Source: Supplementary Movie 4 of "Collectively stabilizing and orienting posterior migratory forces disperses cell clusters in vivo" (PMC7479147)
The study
The authors use two-photon live imaging of Drosophila embryos to study how primordial germ cells (PGCs), which sit as a cluster inside the embryo surrounded by the endoderm, behave during the developmental period when PGC clusters normally disperse, and what the G-protein-coupled receptor Tre1 does in this.

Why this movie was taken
It is part of the basic description of PGC shape, F-actin and movement, and follows one cell in a tre1-/- mutant embryo; a companion movie follows wild-type cells. It is a single panel showing one Z plane. The PGCs express lifeact-tdTomato (nanos promoter), which reports F-actin, shown in pseudocolour from dark (low) to bright yellow-white (high). The cyan outline was added by the authors to mark the tracked PGC. Imaging covers about stage 9 to stage 10 of embryogenesis. The printed clock runs from 0 to 46 min over 24 frames, so about 2 min per frame. No scale bar is visible in the frames seen.

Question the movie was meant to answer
How do the position, shape and F-actin of a single tre1-/- PGC change over this period, if at all?

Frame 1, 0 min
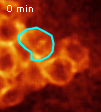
The primordial germ cells (PGCs) are still packed in a cluster, each held in shape by a cortical F-actin shell under its membrane. Lifeact is expressed in the germ cells only, so the endoderm around them stays dark, and the cluster's edge marks where germ cells meet gut tissue. In wild-type embryos, earlier work shows that Tre1 helps PGCs polarise radially, detach from the cluster and migrate out through the endoderm (PMC13273321). This cell has no Tre1, so the movie tests which shape changes, actin dynamics and movements remain without that receptor.

The tracked PGC sits near the cluster margin, with one side against other PGCs and the other facing endoderm, although another PGC lies close beyond part of that outer side. It is broadly rounded, with a small angular corner on the neighbour side. Lifeact is strongest at that corner and at another PGC-facing edge, and weaker along the outer side. This could be real cortical asymmetry, but where PGCs touch, two cortices lie too close to separate, which adds signal. Neighbouring PGCs show the same pattern: actin-rich rims and contacts around a dim interior, probably including the nucleus. The tracked cell's fainter internal patch may be cytoplasmic actin or cortex grazed by this plane. The corner may be a small protrusion, a short tail or simply packing; one frame cannot tell whether it is active.

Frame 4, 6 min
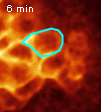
Without Tre1, this PGC still remodels its cortex and by 6 min has polarised: Lifeact is concentrated in a tapered end pointing into the cluster, while the outer side stays smooth, rounded and low in F-actin. On the way, the corner noted earlier became by 2 min a pointed, actin-filled extension wedged between two neighbouring PGCs, so it was more than passive packing. It is gone from this plane by 4 min, leaving an angular cell body, so the first extension did not last and the second points another way.

Migrating PGCs from wild-type embryos rely on contraction and backward cortical flow rather than on actin-rich leading protrusions (PMC9473612), and they leave the cluster trailing an actin-rich tail. These tapers are therefore probably tail-like, contractile ends more than pushing fronts. Squeezing or pulling by adherent neighbours could also shape them, and the first may have left the plane instead of retracting. Neighbours rearrange too, so the cell's small shift is not clear evidence of migration; it remains near the cluster margin.

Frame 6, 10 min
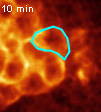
The PGC withdraws its inward tip and reshapes on another side, while F-actin stays biased toward the cluster. At 8 min the tip has thinned to a narrow point with intense Lifeact near its base and along the cluster-facing side, and the dim zone, probably the nucleus, lies toward the outer side. By 10 min the tip is blunt, and Lifeact is spread more broadly through that end. Actomyosin contraction probably drew it in, though loss of an adhesive hold on neighbours, or the tip leaving this plane, could look the same.

Also by 10 min, the cell has extended a new taper along a rounded neighbouring PGC. This point has little F-actin, unlike the earlier ones, so it may be cytoplasm pressed into a gap, or a bleb-like bulge, rather than an actin-rich tail or protrusion. The F-actin bias has thus outlasted the tip, but the cell remains near the cluster margin. Beyond its outer side lie Lifeact-positive cells, probably PGCs, that fade in this plane to bright arcs.

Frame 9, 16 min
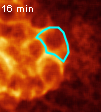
Without Tre1, the PGC keeps changing shape but does not leave the cluster, and its neighbours now seem to account for much of its form. It shortens into a flattened oval by 12 min, spreads into two opposed points by 14 min, then draws both back by 16 min, ending as a cap whose concave side fits two rounded PGCs. The outer taper has persisted at the neighbour's shoulder since 10 min, so not every extension is brief. It lengthens and shortens while staying low in F-actin, and the intense cortex beside it looks like the neighbour's, which favours cytoplasm filling a wedge between cells over an actin-driven front.

The actin-rich patch at the inward end has dispersed by 14 min, so that bias was temporary. At 16 min Lifeact is strongest along PGC contacts, where both cortices contribute, and the outer side stays weak. Adhesion probably holds the cell in place, although adhesion is not measured here. The Lifeact-positive structures beyond it have faded, probably by leaving the plane.

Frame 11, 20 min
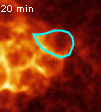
The PGC again becomes front-back asymmetric, with an F-actin-rich tail pointing into the cluster and a rounded, low-actin end facing outward. By 18 min it has elongated outward, with bright Lifeact foci gathered in its still-broad inner end. By 20 min that end has narrowed into a pointed tail, and the dim zone, probably the nucleus, fills the outer half. Rear actomyosin contraction could push cytoplasm forward this way, but a tail held by neighbours' adhesion would look similar, and the neighbours' cortices add to the signal there.

Wild-type PGCs leaving the cluster take much the same form, with a bright tail behind a rounded, dim front. Earlier work found that rear markers still accumulate in tre1 mutant PGCs, but more weakly and in random orientations (PMC9473612). Losing Tre1 therefore may not abolish asymmetry, but may leave it unstable and poorly aimed. The cell now bulges further past its neighbour, yet its tail remains embedded, so it has not left. The outer taper has rounded off, and the inward F-actin bias of 6–10 min has returned, so this polarity recurs.

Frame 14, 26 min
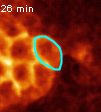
The PGC loses the front-back asymmetry it had at 20 min and settles back against its neighbours, so without Tre1 that polarity lasted only a few minutes. By 22 min the inward tail has been replaced by a broad, flat face against other PGCs, as if the cell had resorbed it, though the tail may have left the plane. By 24 min the cell is compact, with a ring of Lifeact around a central dim zone, which strengthens the reading of that zone as the nucleus. By 26 min the cell has flattened along the cluster margin, the nucleus lies in its inner part, and a blunt taper again follows the neighbour's shoulder.

A modest F-actin focus appears near the outer side at 22 min but builds no lasting front. Lifeact is again strongest at the PGC contact by 26 min. The outward bulge shrinks, but neighbours shift the same way, so cluster movement explains part of this retreat. A separate Lifeact-positive body, smaller than the tracked cell, brightens beyond it; it may be part of another PGC cut by this plane, or a fragment shed by one.

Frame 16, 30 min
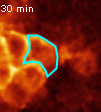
Without Tre1, the PGC can still extend a large lobe outward, but it does not turn it into an exit from the cluster. At 28 min the cell is pear-shaped: its nucleus sits in a rounded inner body, while a broad, blunt lobe reaches past the neighbour's shoulder toward the small outer Lifeact-positive body. The lobe has diffuse Lifeact and no intense actin cap, so cytoplasm was probably pressed into it by contraction or by squeezing from neighbours, rather than driven by a dense actin front; an adhesive pull from outside could also contribute.

By 30 min the waist is gone and the cell is a cap moulded around two rounded PGCs, with one point wedged inward between them and a low-actin taper along the neighbour's shoulder. The nucleus is less distinct, and the neighbours have also rearranged, so a change of plane may contribute. Lifeact now brightens along part of the side free of visible PGC contacts, which suggests genuine cortical enrichment there, though only at this time point. The outer body now lies close to the cell, with a dimmer, rounded, PGC-sized body beyond it; whether they touch is unclear in this plane.

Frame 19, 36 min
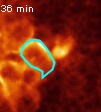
The PGC now builds a strong F-actin crescent on its outward side, and it stays in the cluster. The cell rounds into an ovoid by 32 min, with the dim nucleus distinct again, sends a point back between its neighbours at 34 min, and loses it by 36 min, when a small, low-actin spike again follows a neighbour's shoulder. Lifeact forms a short cap at 34 min, then spreads into an intense crescent by 36 min. Much of it faces the dark endoderm, so overlapping PGC cortices cannot explain it all. The edge there stays smooth, suggesting a contractile cortex more than a protruding front. In migrating PGCs, contractile proteins gather at the rear, and without Tre1 they do so in random orientations (PMC9473612), so this may be a rear forming on the wrong side, though myosin is not imaged. My 30 min caution that this enrichment was confined to one time point no longer holds.

The outer Lifeact-positive structure abuts the cell at 32–34 min, where the cell's side is briefly indented, then becomes a compact, bright body with arms extending away. It may be another PGC's actin-rich tail, or a cell fragment; its link to the crescent is unclear.

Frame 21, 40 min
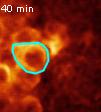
Without Tre1, the PGC reverses its F-actin bias again, losing the outward crescent within about 2 min and concentrating F-actin toward the cluster. At 38 min it is elongated, with a Lifeact-rich inner point and the nucleus displaced outward, resembling the 20 min polarity. By 40 min the point has broadened into a flat face against a neighbouring PGC and the cell has rounded up. Lifeact fills the wide inner cytoplasm and thins to a rim around the now very clear nucleus, which still sits in the outer half. The asymmetry thus outlasts the tail, but the outer end retracts rather than advancing, so even this outward-facing polarity does not carry the cell out; the plane may also now cut the nucleus more centrally.

The crescent was therefore transient, despite its strength. The outer Lifeact-positive body presses against the cell at 38 min, and by 40 min a faint halo lies beyond it. It could be the actin-rich end of another PGC or a shed fragment, since wild-type PGCs can leave detached, actin-rich tails of this kind; pressure from it could also help push the outer end back.

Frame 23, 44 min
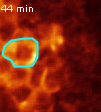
Without Tre1, the PGC turns its polarity round and moves inward, rebuilding an F-actin crescent on its outward flank. At 42 min the actin-filled inner end seen at 40 min has dimmed, and a thin Lifeact band lines the outward flank. By 44 min that band is a thick, intense crescent, while a blunt, Lifeact-rich lobe extends into the cluster on the opposite side and the nucleus lies between them. The cell thus has two actin-rich regions. The crescent borders smooth cortex that does not advance, and it lies behind the direction of movement, as a contractile rear would, perhaps pressing cytoplasm into the lobe. Most of the inward shift comes before the crescent peaks, however, so the crescent need not have caused it, and squeezing by neighbours could also contribute.

The cell moves inward by about a third of its diameter between 40 and 44 min, mostly in the first 2 min. Other PGCs come into view beyond this flank, faintly at 42 min and then as several joined outlines at 44 min. They may have moved in against the cluster or entered the plane, so "cluster margin" describes only the plane sampled. The outer Lifeact-positive body breaks into separate foci.

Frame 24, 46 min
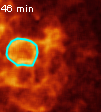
Without Tre1, the PGC draws in its lobe and weakens its crescent within about 2 min, finishing nearly round and still among its neighbours. By 46 min the inward lobe has been drawn back while the outer edge has barely moved, so the lobe did not pull the cell body further into the cluster. The outward crescent has thinned to a modest rim, but the inner half stays rich in Lifeact. Lifeact is strongest along the short flat face against the PGCs beside it, where a neighbour's cortex may add signal, with a broader patch on the roughly opposite, inner shoulder. Cortical tension probably rounds the cell as the crescent disperses. The nucleus is less distinct and Lifeact is high across the whole section, which suggests that this plane now grazes cortex or actin-rich cytoplasm.

The outer Lifeact foci have merged into a diffuse body reaching toward the cell, though contact is unclear.

Over 46 min, this PGC repeatedly polarises and reshapes, but no F-actin bias lasts and it never visibly leaves. One cell in one plane cannot show how much of this is specific to losing Tre1; that needs the wild-type comparison.

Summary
PGCs have a contractile, F-actin-rich cortex and adhere to one another in a cluster. From other work, Tre1 helps them polarise radially, detach and disperse through the endoderm (PMC13273321), with contractile proteins at the rear (PMC9473612). This PGC lacks Tre1, yet its cortex stays dynamic and it still polarises. It first has an actin-rich inner taper and a rounded, low-actin outer end at 6–8 min, then moulds itself around rounded neighbours (16 min). The same tail-like polarity returns at 18–20 min, and by 26 min the cell has settled back against other PGCs. It extends a broad outward lobe at 28 min and builds an outward F-actin crescent by 36 min. The bias then switches inward (38–40 min), and outward again with a second, inward actin-rich lobe (44 min); the crescent weakens as the cell rounds up (46 min). The inner tapers resemble tails of departing wild-type PGCs, and the outward crescents may be rears formed on the wrong side. Contraction, local actin assembly and squeezing by neighbours probably all contribute, but myosin and adhesion are not imaged. The cell never visibly leaves the cluster.

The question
The movie partly answers it. Shape clearly changes, from broadly rounded (0 min) to cap-shaped (16 min), flattened (26 min), rounded (40 min) and nearly round (46 min). F-actin changes too: bias is inward at 6–10, 20 and 38–40 min, outward at 36 min, at both ends at 44 min, and weaker at 46 min. Position changes without exit. The slow outward and later inward drift partly follows movement of the whole cluster; the clearest movement of the cell itself is inward, by about half a cell diameter between 38 and 44 min. The cell's area in this plane varies by roughly 40%, so some apparent changes of shape come from different levels of the cell. One mutant cell in one plane cannot show which features depend on Tre1; that needs many cells, three-dimensional tracking and wild type.

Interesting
1. The F-actin bias flips between inward and outward sides within about 2 min (36–38 min). This fits a cortex that polarises spontaneously without a stable directional cue; rear markers are randomly oriented in other tre1 mutant PGCs (PMC9473612). Confidence is moderate, because plane shifts could contribute. Three-dimensional imaging of Lifeact with myosin or a Rho activity sensor, in both genotypes, would test it.

2. The dim zone, probably the nucleus, sits away from the actin-rich end at 6–8, 20 and 38–40 min. Contraction there could push the nucleus and cytoplasm away. Confidence is moderate for the position and low for the cause. A nuclear marker plus local laser ablation of the cortex could test it.

3. A low-actin taper recurs along a neighbour's shoulder (10–16, 26, 30 and 36 min). It may be cytoplasm filling a gap, or a bleb, rather than an actin-driven protrusion. Confidence is low to moderate. A membrane marker with faster imaging would reveal blebs, and ablating the neighbour would test whether it shapes the taper.

